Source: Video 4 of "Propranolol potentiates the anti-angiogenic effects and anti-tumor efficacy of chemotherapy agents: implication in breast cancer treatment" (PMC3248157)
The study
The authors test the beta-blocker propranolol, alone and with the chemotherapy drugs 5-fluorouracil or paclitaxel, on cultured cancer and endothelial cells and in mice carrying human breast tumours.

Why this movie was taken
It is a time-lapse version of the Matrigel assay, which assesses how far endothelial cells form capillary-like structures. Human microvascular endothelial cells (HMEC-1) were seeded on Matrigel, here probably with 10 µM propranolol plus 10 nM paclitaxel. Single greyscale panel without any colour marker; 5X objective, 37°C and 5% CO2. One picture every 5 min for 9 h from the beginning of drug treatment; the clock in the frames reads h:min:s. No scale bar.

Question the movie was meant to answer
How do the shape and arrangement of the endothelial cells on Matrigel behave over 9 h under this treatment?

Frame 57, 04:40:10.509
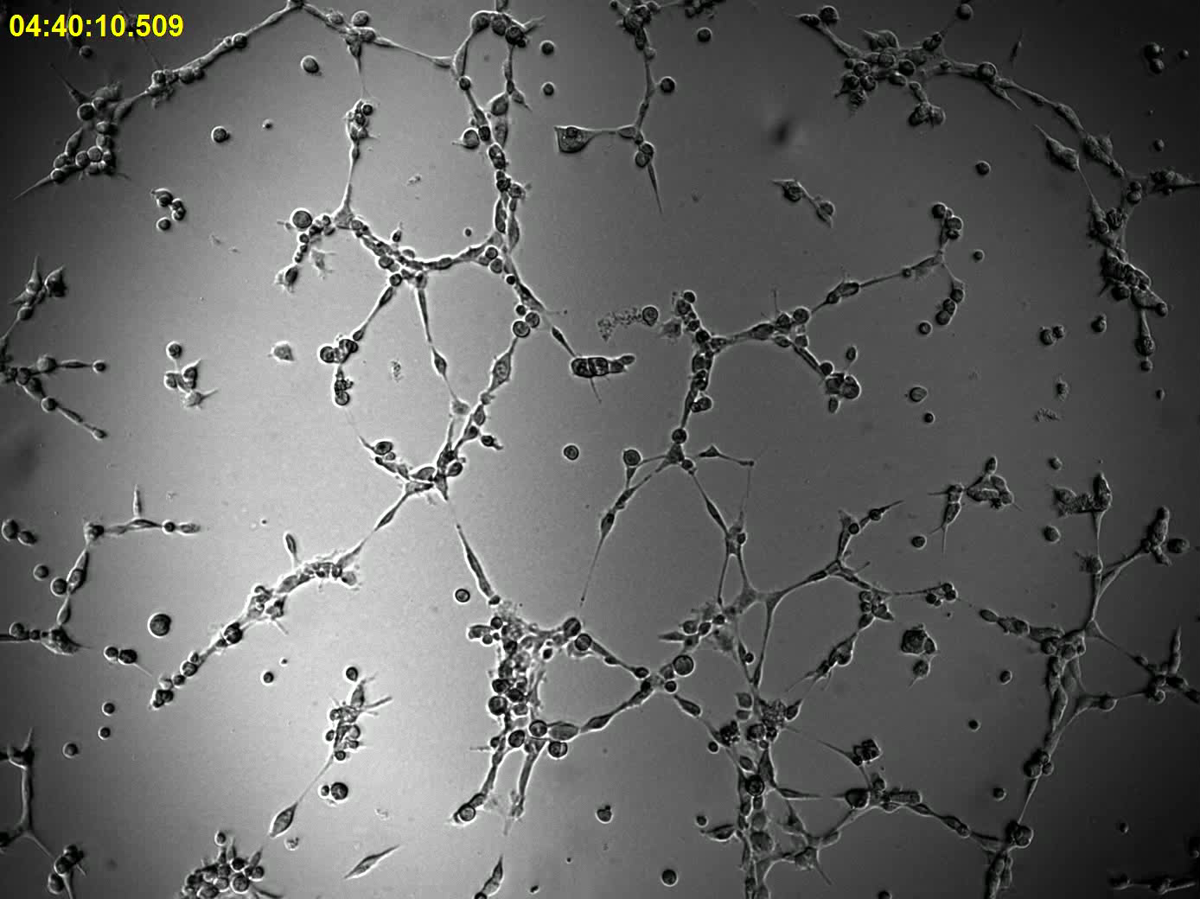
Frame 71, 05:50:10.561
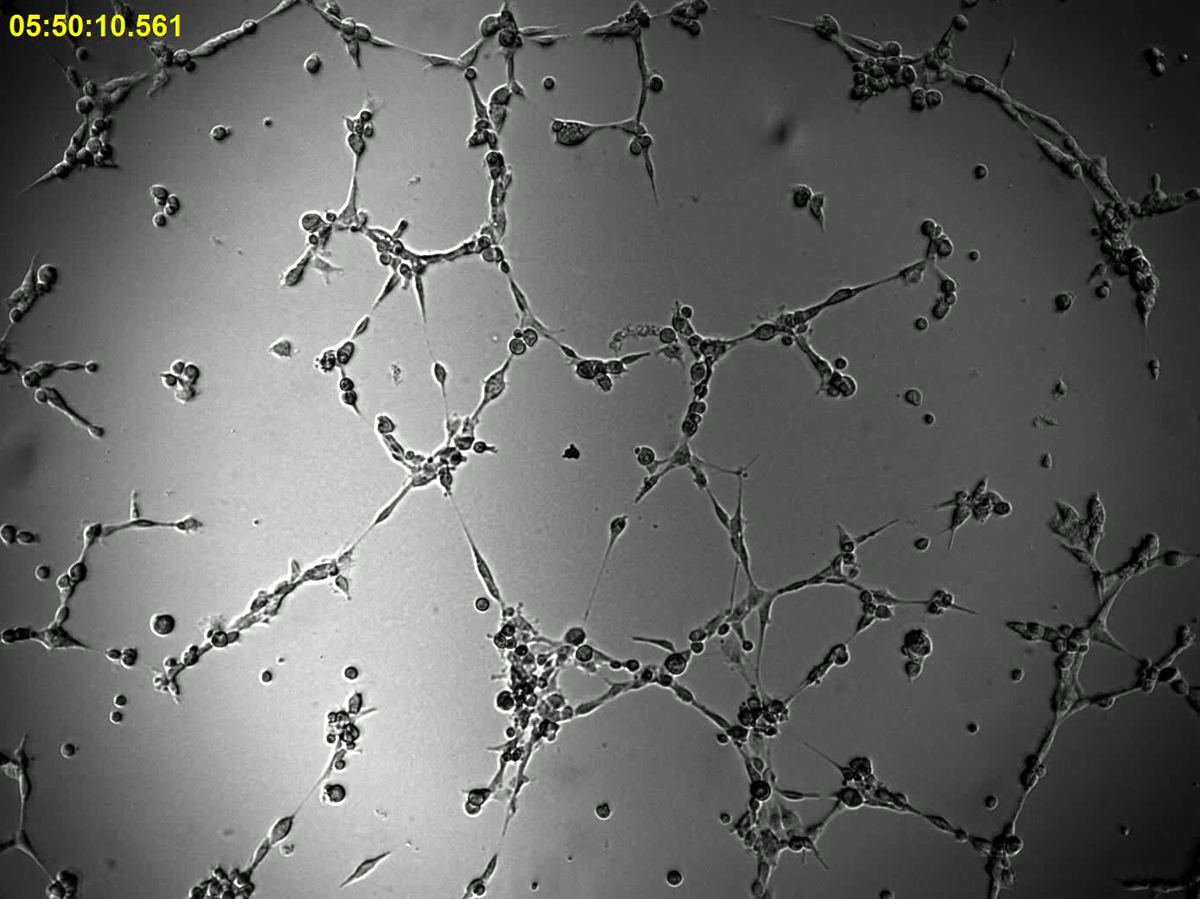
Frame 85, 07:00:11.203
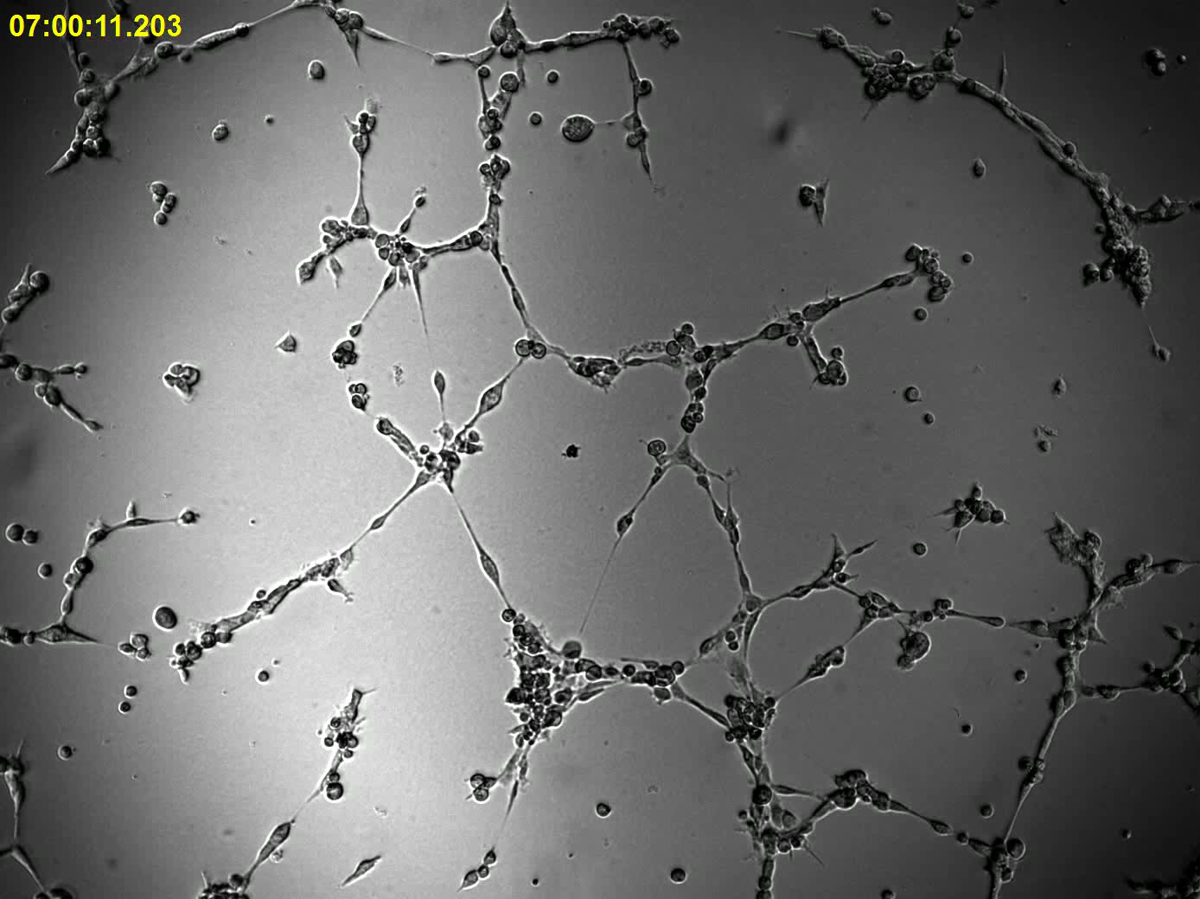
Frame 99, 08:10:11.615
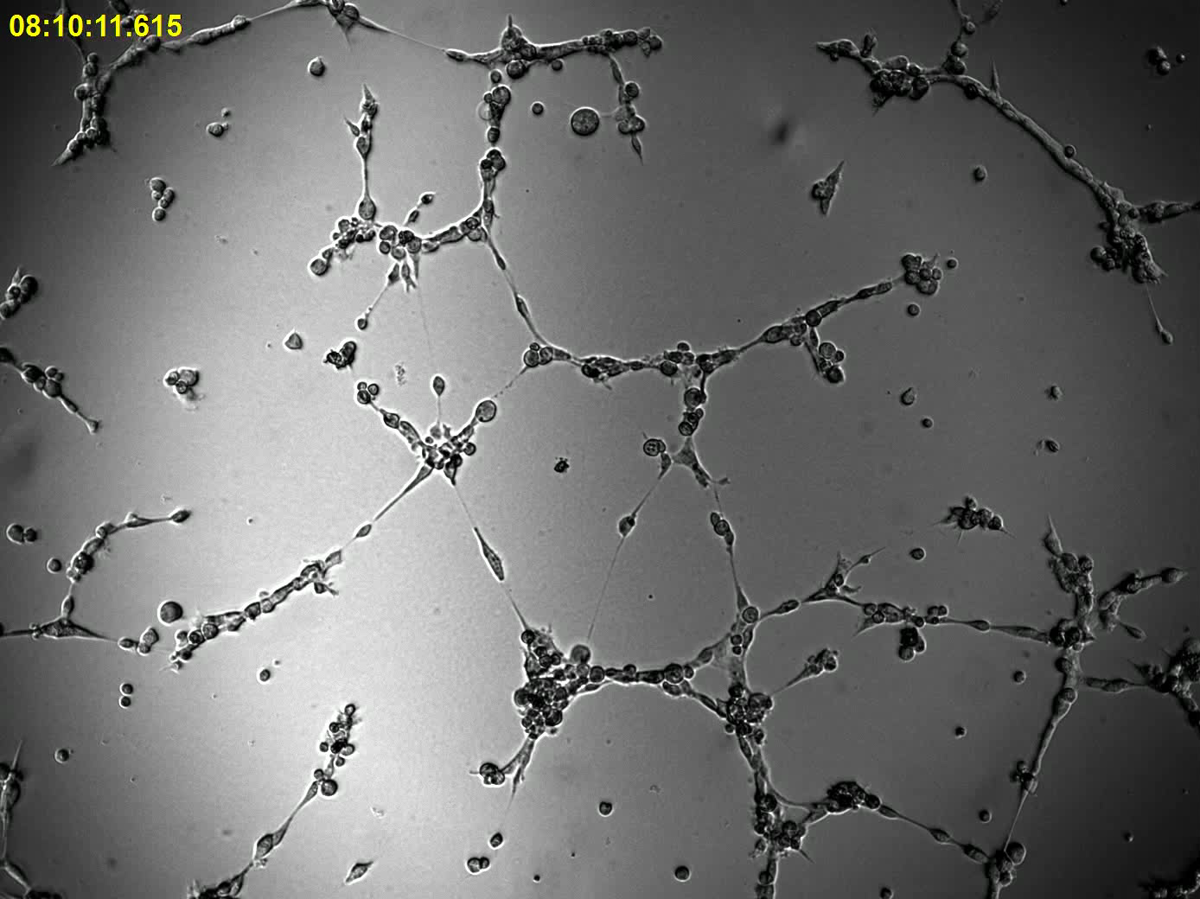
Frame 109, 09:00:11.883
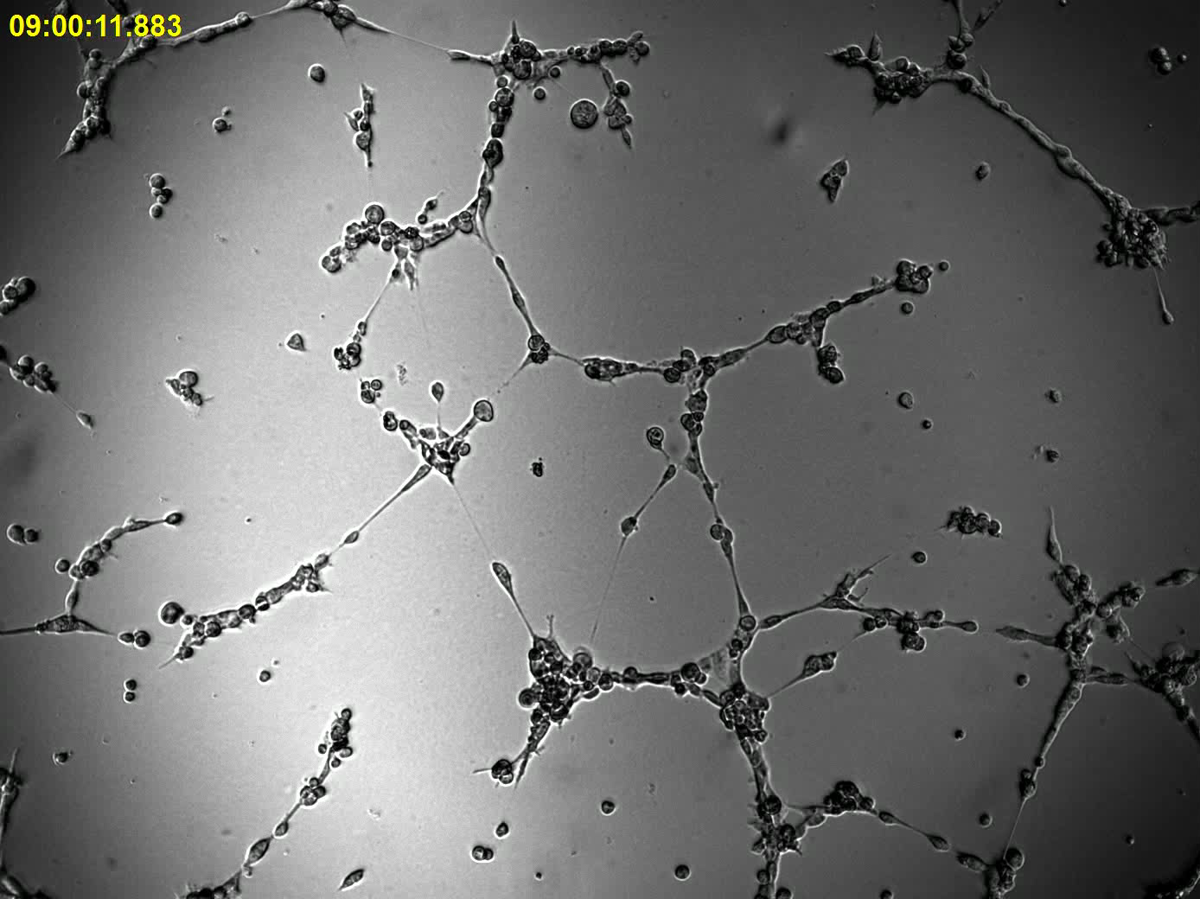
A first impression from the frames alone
A bridging cell switches which end is firm: a tug-of-war with a late polarity flip. Seen: early in the bridge (about 4:05-5:20) the cell body sits near the lower cluster on a faint upper thread. By about 6:10-7:00 the upper process is thick. By 7:55-8:10 the lower process has thinned to a thread. By 8:25-9:00 this has reversed, with a firm lower process, an almost invisible upper thread and the body displaced toward the cluster. The notes describe the late part as slow movement toward the cluster; over the whole movie the thin and thick ends exchange roles twice, the second time within about 15 min. Inference: thinning is not simply progressive failure. One cell may redistribute adhesion and contractility between two anchors, and dynamic microtubules could normally bias that choice, so a microtubule drug might leave it undecided.

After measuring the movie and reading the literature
A bridging cell swaps its gripping end
One blood-vessel cell strung between two clumps withdrew its lower arm, then its upper arm, then rebuilt the lower one within about 35 minutes; this full return was seen in 1 of 6 bridges examined, but arms also collapsed in the single-drug movies, so it looks like ordinary stop-and-go crawling along a line.

What cannot be tested comes first: these are unlabelled images, so adhesion, contraction, tension and microtubules are not seen, and I examined six bridges chosen by eye, not every bridge.

Endothelial cells on Matrigel pull themselves into strands, and gaps are often crossed by a spindle-shaped cell anchored at both ends. The first reader noticed one such cell changing which end was firm. The late switch is real. The upper process thickens between about 5:20 and 7:50 (darkness about 0.2 to 1.4; blank gel 0.07-0.08). The lower process opens a gap at frame 96, stays open through frame 100 and is refilled, unevenly, by frame 103 (0.57, then 0.00, then 0.66). The body turns from moving up to moving down by about 20 px. Drift and focus show no step then.

The order matters. The lower end let go first; 10-15 min later the upper end withdrew; briefly the cell was short at both ends; only then did it extend downward again. This is release, withdrawal and re-extension, not a direct exchange. The earlier exchange claimed by the reader could not be measured, because the lower end lay against the cluster. The upper tip had already collapsed and regrown at frames 44, 53 and 60-64. The lower cluster recedes before the lower process fails; tension as trigger is inference.

Is it the microtubule drug? Collapse of a process occurred in 4 of 6 bridges: the combination cell, 1 of 1 with propranolol alone (slow thinning, then loss) and 2 of 2 with paclitaxel alone. It occurred in 0 of 2 untreated bridges. Paclitaxel is therefore not required for collapse, but some drug contribution is not excluded. The full return was 1 of 6, in the combination movie. Of the other three collapses one refilled thinly and failed again and two never recovered. These counts cannot compare treatments.

The source paper reports regression of structures in this movie but, in the passages and figures opened, not this behaviour. Two-ended protrusion, oscillation over 10-60 min and spontaneous reversal are established on narrow lanes; seesawing arms are known in endothelial cells on networks. Low-dose paclitaxel lengthened pauses without altering directionality in another cell type. Only the setting is new.

The best reading is ordinary one-dimensional crawling with a reversal. The main doubt is whether a spike from the lower cluster helped rebuild the lower process, since a stub remains there during the gap.

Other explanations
1. Drug-induced indecision between anchors (microtubules). For: the full return was seen only in the probable combination movie (1 of 1 bridge against 0 of 5), and collapse was absent from 2 of 2 untreated bridges. Against: collapse occurs with propranolol alone (1 of 1), so paclitaxel is not required for that part; in CHO cells 10 nM paclitaxel left directionality normal and increased pauses. Numbers too small to test. About 13%.
2. A protrusion from the lower cluster makes the new lower process. For: a tapered stub stays on the cluster through the gap, frames 96-100; cluster spikes occur in Video 3. Against: no second body on the bridge; the body's own tip reaches down at 101-103 and the cell moves that way. A partial contribution cannot be excluded. About 12%.
3. Focus or illumination. Against: no step in sharpness at the flip, body displacement, and after frame 100 the two ends change in opposite directions (at 98-100 both were low). Below 2%.
4. Rounding before division or death. For: body shortens at frames 104-109; a cell rounds on a Video 1 thread. Against: still spindle-shaped and attached when the movie ends. About 3%.

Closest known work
Nearest: PMC11062138 (opened, passages): review of cells on one-dimensional lanes. Same: protrusions at both ends, protrusion competition, oscillations of 10-60 min, spontaneous reversals. Differs: single cells on patterned lanes, no clusters as anchors. Left as new: only the setting, a Matrigel bridge between two clusters refilled after a gap.
PMC12757058 (opened, passages): HUVEC on adhesive hexagonal networks show seesaw oscillations of competing arms. Differs: branched cells, patterns, no drug.
PMC3248193 (opened, passages): 10 nM paclitaxel in CHO cells suppresses microtubule dynamics and increases pauses, directionality normal. Differs: wound edge.
PMC9982589 and PMC5898915: not opened, abstract openings only.

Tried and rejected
Thresholded body segmentation lost the cell in every frame because of my wrong seed, so it is uninformative; replaced by straightened strips. The lower 'beside body' measurement before about frame 75 is contaminated by the cluster and was not used. The Video 2 strip is wrong before about frame 42, and misses part of a thin thread visible at frames 63-68 in a check, so its late values mean very thin, not absent. Video 1 and the right Video 3 bridge were judged by eye, not measured. Focus and repeated frames rejected. Searches for drug effects on two-ended cells and Matrigel live imaging found nothing closer; the search covers titles and abstracts only.

